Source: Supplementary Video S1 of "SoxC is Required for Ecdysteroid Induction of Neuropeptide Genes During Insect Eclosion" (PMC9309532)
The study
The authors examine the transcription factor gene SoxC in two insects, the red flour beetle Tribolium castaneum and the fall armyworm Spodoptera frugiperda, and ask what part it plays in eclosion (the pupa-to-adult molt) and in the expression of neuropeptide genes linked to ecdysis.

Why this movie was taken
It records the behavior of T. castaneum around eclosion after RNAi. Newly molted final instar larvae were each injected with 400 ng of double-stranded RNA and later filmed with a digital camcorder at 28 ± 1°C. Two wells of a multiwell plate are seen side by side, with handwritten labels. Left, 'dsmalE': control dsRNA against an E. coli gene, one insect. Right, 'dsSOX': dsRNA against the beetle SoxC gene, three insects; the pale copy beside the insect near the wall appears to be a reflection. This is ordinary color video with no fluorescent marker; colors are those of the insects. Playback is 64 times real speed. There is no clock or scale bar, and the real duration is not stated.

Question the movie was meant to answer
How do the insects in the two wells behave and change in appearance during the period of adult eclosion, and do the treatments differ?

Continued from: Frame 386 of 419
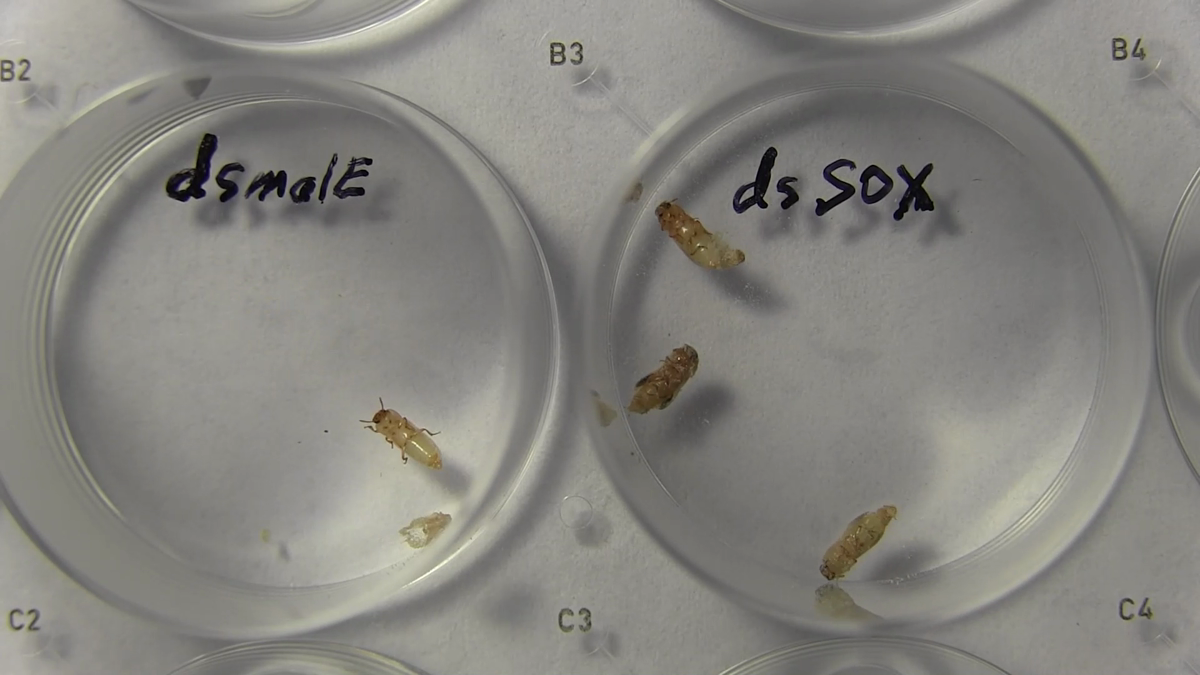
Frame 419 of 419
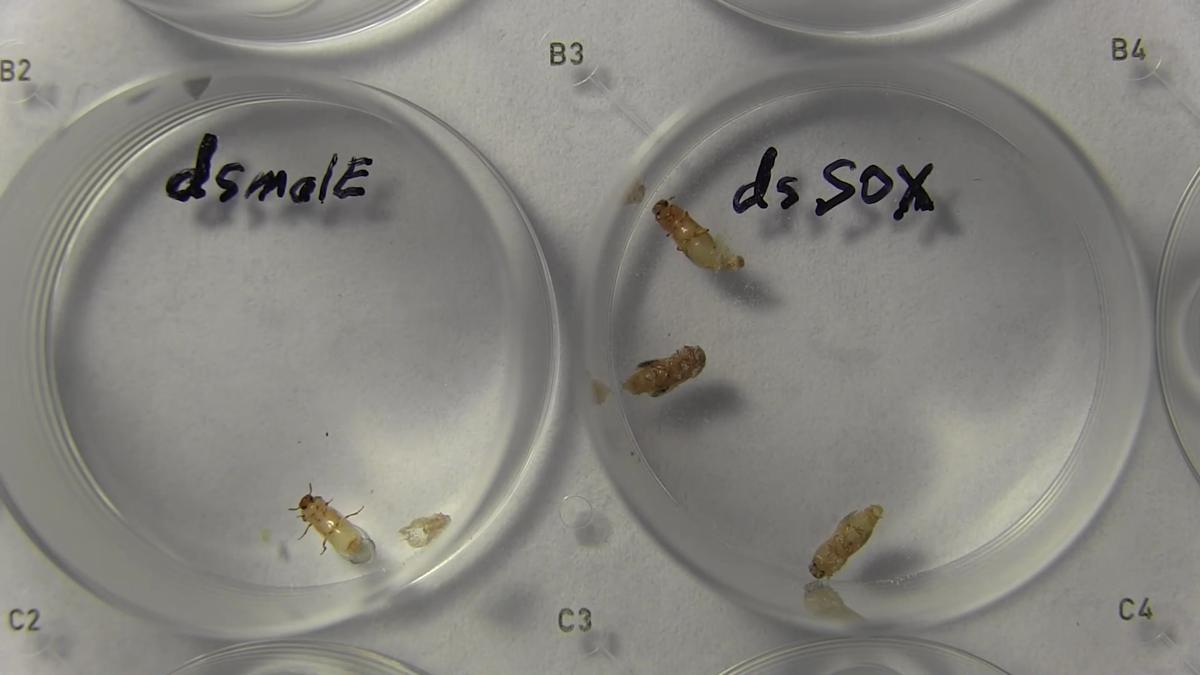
The dsmalE control goes on to post-ecdysis wing expansion. Soon after shedding it rights itself and walks to about two body lengths from its cast skin, then returns and settles on its back a body length from it, legs spread. About a third of the way through the interval the hindwings begin to show beside its abdominal tip; by midway they spread past it as translucent sheets and stay extended to the end. Abdominal contraction probably forces hemolymph into the soft wings; in Tribolium, bursicon signalling supports elytral and hindwing development and cuticle sclerotization after ecdysis (PMC8567023). The abdomen remains pale, and hindwing folding is not yet seen.

The dsSOX insects do not catch up. The first, browned with its wing tips out, pivots once and settles, and the third bends slightly at the wall, still encased. The middle one, its thorax now browned too, moves its freed legs, but crumpled skin still sleeves its narrow tail and no detached skin lies in the well.

Thus SoxC dsRNA animals start moving and partly loosen, but none shows clean shedding. This fits impaired ecdysis, through weakened peptide signalling or poor cuticle separation; behavior alone cannot distinguish these, and there is only one control.

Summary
At adult ecdysis, peptide hormones in insects trigger abdominal contractions that split the pupal cuticle and push it backward; wing expansion and tanning, which bursicon supports, follow. All four beetles began as enclosed, partly pigmented late pupae (frame 1). The first dsSOX insect crossed its well by frame 51 and partly loosened its legs and wings by frame 77. It then flexed on its back and browned while still encumbered to the end. The middle dsSOX insect lifted its wings off its sides at about frame 185, slid its skin back and freed head and legs by frame 195, and extended then hid its hindwings between frames 210 and 263, but kept the crumpled skin at its tail to the end. The third became vigorous before frame 296, crossed the well by frame 339 and stalled, encased. The dsmalE control mostly rested or pivoted until about frame 370, freed its head and legs by frame 385, lay beside its cast skin by frame 386, and held its hindwings extended by frame 419. Frames give order only; real durations are uncertain.

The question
The movie answers this partly. The control rolled, straightened, shed a detached skin, stayed pale and extended its wings (frames 340–419). All three dsSOX insects moved vigorously, often for longer, yet none left a detached skin: two remained encumbered, one of them browned (frames 78, 296, 419). The third case, the middle insect, matched the control in order and nearly in pace, from wings lifting to legs free (frames 185–193 against 379–384), but then kept its skin for over 200 frames. The treatments therefore differ in completing ecdysis rather than in the ability to move or to start. With one control and three treated insects, the difference is suggestive. Behavior cannot show whether neuropeptide expression changed, and the third insect might have shed later.

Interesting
First, the first dsSOX insect browned while encumbered (frames 78–419), and the middle one browned over head and thorax with skin still at its tail (frames 263–419), whereas the control shed while pale. Tanning may proceed without completed shedding, though old cuticle or drying could contribute. I am moderately confident. In Tribolium, bursicon-receptor RNAi affected tanning and arrested adult ecdysis when given in the final larval instar, but not tanning when given later (PMC5132263), so bursicon's part here is open. Time-lapse with cuticle sections and bursicon measurements or rescue would test this.

Second, the middle dsSOX insect slid its skin back, freed its legs and extended its hindwings, yet its tail stayed trapped (frames 187–419). Wing extension may not require complete shedding, or knockdown may have been weaker in this animal. I am confident of the wings and of the retained skin, but not of what holds it. Close-up imaging and SoxC qPCR in each filmed insect would help.

Third, dsSOX insects stalled after vigorous crossings (frames 51–78 and 296–339), suggesting that the initial drive survives while a later motor phase or cuticle separation fails. Knockdown of the ETH receptor in Tribolium instead arrests pharate adults before ecdysis begins (PMC7736071), and bursicon or its receptor RNAi weakens pre-ecdysis contractions (PMC2942807), so a partial or downstream peptide defect is plausible. This is tentative. Recording abdominal rhythms, examining apolysis histologically and injecting ETH or CCAP could separate these, as could gently removing the old cuticle and watching subsequent behavior.

